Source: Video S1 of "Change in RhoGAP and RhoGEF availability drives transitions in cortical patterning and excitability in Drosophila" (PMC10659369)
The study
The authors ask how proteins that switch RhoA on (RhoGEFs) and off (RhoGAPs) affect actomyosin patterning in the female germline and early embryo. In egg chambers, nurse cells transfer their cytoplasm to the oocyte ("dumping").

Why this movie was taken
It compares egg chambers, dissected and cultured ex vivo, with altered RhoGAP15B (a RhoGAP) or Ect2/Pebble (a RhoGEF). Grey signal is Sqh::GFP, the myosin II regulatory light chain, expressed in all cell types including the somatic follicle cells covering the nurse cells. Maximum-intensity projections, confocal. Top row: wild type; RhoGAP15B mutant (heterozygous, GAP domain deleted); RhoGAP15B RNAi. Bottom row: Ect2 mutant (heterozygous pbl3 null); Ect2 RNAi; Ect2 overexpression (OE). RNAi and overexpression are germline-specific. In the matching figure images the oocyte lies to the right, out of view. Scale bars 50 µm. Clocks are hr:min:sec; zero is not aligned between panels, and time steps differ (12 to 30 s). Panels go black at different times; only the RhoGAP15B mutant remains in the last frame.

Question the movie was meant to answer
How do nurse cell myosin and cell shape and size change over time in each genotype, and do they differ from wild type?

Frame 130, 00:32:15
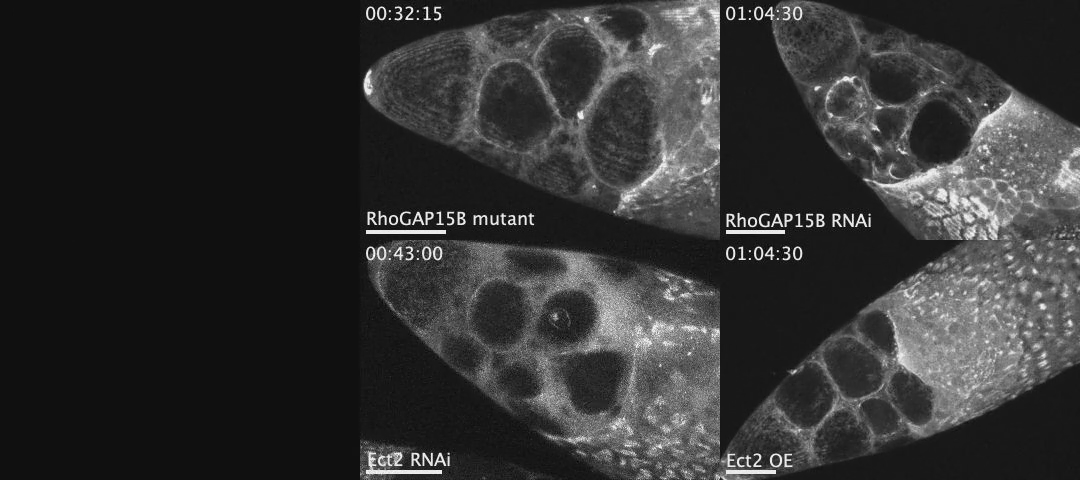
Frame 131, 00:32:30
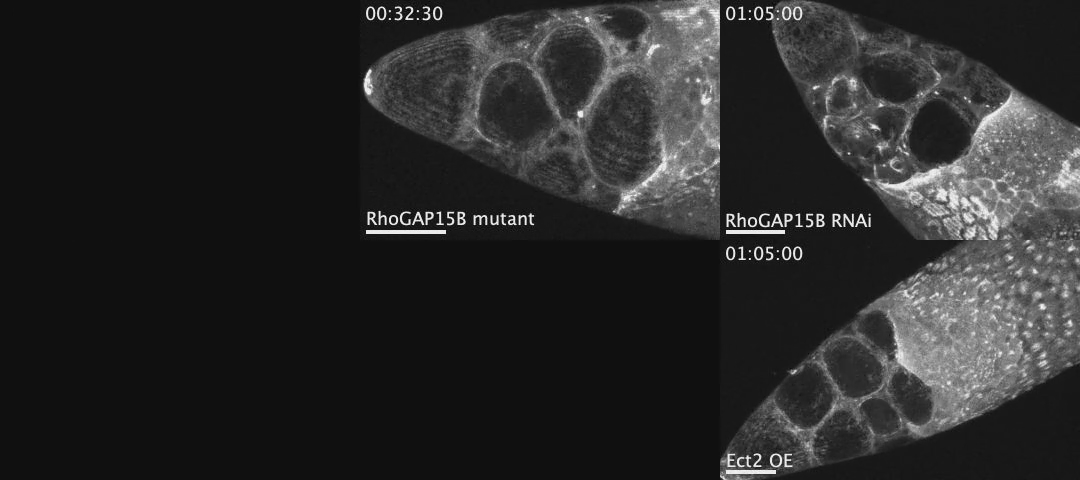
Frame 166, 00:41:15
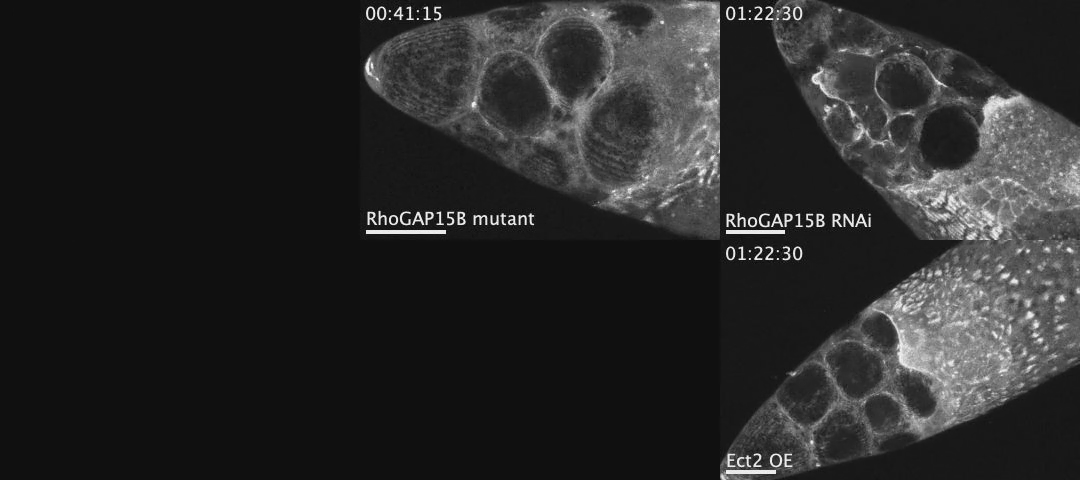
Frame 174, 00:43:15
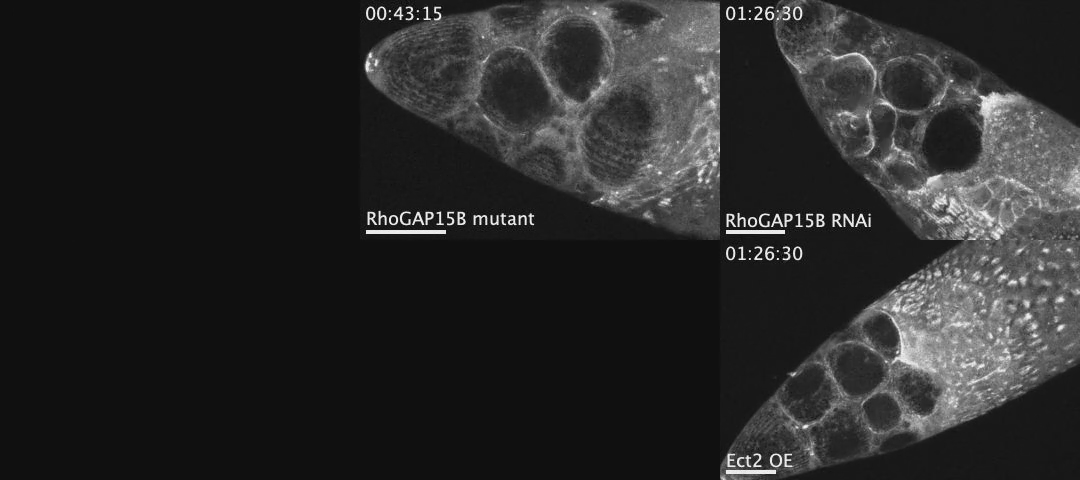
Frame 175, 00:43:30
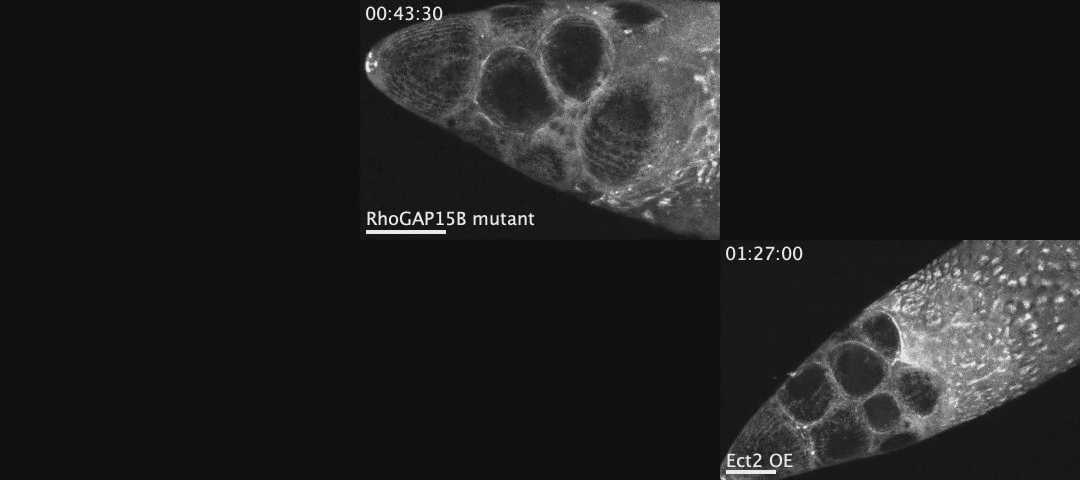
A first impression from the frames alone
A collapsed nurse cell appears to refill, then carries a myosin arc around its cortex. Seen: a broad profile opens from about 1:14, ends in a scalloped bright outer edge by 1:22:30, then compacts as dense Sqh::GFP shifts from the outer edge to the side facing the small cells and on to the side facing the upper central cell by 1:26:30. Inference: cytoplasm probably returned from contracting neighbours, and the refilled cell then started its own moving contraction. Depleting this RhoGAP would then spare the ability to switch contraction off behind a moving zone, but contraction among the cells may be poorly coordinated. A depth shift or incomplete knockdown could also explain it.

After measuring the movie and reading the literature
Shrunken nurse cell widens as myosin waves repeat
In one fly egg chamber with the Rho-off switch RhoGAP15B depleted, one shrunken nurse cell comes to cover about twice the area in the projected image, while a bright myosin band sweeps part-way around its edge twice in the same direction; why it widens (filling from the tip cell, merging with a neighbour, or a change of depth) is untested.

What caused the widening is untested: there is no volume, membrane marker, cytoplasm tracer or second knockdown chamber. The finding is one cell in one chamber.

In the RhoGAP15B RNAi panel the cell beside the tip cell shrinks for an hour and then covers more area again. Its hand-drawn projected outline goes from 670-750 um2 at frames 118-134 to about 1450-1800 um2 from frame 148. A 3 px drawing error does not close that gap, but only 8 of 22 widened frames have a detectable border on all sides; in others the left or lower-right edge is at background. The final compaction described by the reader is within error.

The moving myosin is real. A bright arc goes from top to left to bottom-left, appears at the right, and repeats about 7 min later. Its centroid advances +697 deg in 14.5 min, fixed centres agree, and none of five other cells in the panel does this, although 6 of 300 random centres reach as large a value. The bottom-right sector stays weak and the centroid jumps across it both times. I therefore claim two partial passes of about 270 deg, probably repeated starts, not one circling wave. Earlier frames show no such consistent direction.

Waves precede and accompany the widening, so the cell did not first refill and then begin contracting. While the target widens, the tip cell loses nearly half its projected area, 4160 to 2336 um2. Supply from the tip cell is my preferred reading at about 45%, but the tip loses more than the target gains. Fusion is a close rival: the authors say cells often fuse in this knockdown, and the lower-right border is undetected in 4 of 22 frames. That border returns in later frames, and borders also vanish elsewhere where myosin is low, so the test does not decide. Depth change is not excluded, and backflow was not measured.

Re-widening is not special to the knockdown: the one wild-type cell measured went from 454 to 929 um2. My direction test failed to register that cell's visible wave (p 0.73-0.90), so no difference between genotypes is claimed, and nothing follows about what RhoGAP15B does.

The source paper already shows the first sweep in this cell. Figure 2D and D' correspond to frames 150-156, and the legend calls such waves erratic and incomplete, in agreement with the gap. What I did not find in the parts read is the re-widening and the second pass. The group's earlier dumping study could not be opened and may describe either. This is a modest extra detail of a known phenotype.

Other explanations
1. Fusion or partial rupture with a neighbour (about 30%). For: the paper says cells 'often fuse' in this knockdown; lower-right border at background in frames 151, 164, 166, 169. Against: border signal is also lost on the left whenever myosin is low there, so loss alone does not show an opening; all five sectors are bordered again at 167-168 and 170-171.
2. Depth change or another part or cell entering the projection (about 15%). For: a new dark profile appears beside it at 153-156; left edge often undetected. Against: outline followed frame by frame; lateral shift at most 0.4 px, which does not test depth.
3. Backflow from contracting posterior neighbours, the reader's idea (about 10%). Their areas were not measured, so neither supported nor excluded; not required given the tip-cell loss.
4. For the arc: one circling wave against repeated waves starting at right/top and ending at bottom-left. The bottom-right gap favours repeated starts (about 65:35).
5. Incomplete knockdown: untested.

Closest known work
Nearest opened: PMC10659369 (source, passages read): same cell, first sweep plotted, waves called incomplete, fusion and stalling stated. Left as new: projected re-widening of this one cell and a second partial pass in the same direction.
PMC9206115 (opened, passages): Ect2 with RGA-3/4 gives spiral Rho waves in frog oocytes; similar GEF/GAP logic, but overexpression, another cell type, no volume change.
Abstract openings only: PMC8548275, hydraulic instability in the worm germline, some cells grow while others shrink, no waves described; PMC12148041, actomyosin waves deform fly fat body cells.
Not opened: the source's reference 13 on nurse-cell dumping, the likeliest place for prior description of refilling. Searches did not return it and one guessed id was not in the open collection, so novelty is uncertain.

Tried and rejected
Unbroken circling: rejected as unproven (bottom-right gap). Specific to knockdown: rejected, wild type re-widens in 1 of 1 cell measured. Wild-type comparison of wave direction: abandoned, the shuffle statistic did not detect direction in the wild-type cell whose wave is visible (p 0.73-0.90), so it lacks a positive control. Lateral drift: at most 0.4 px. Dependence on drawn ellipses: fixed centres agree. Border test for fusion: run, inconclusive. Interior grey level as a tracer: uninformative. Final compaction: within outline error.

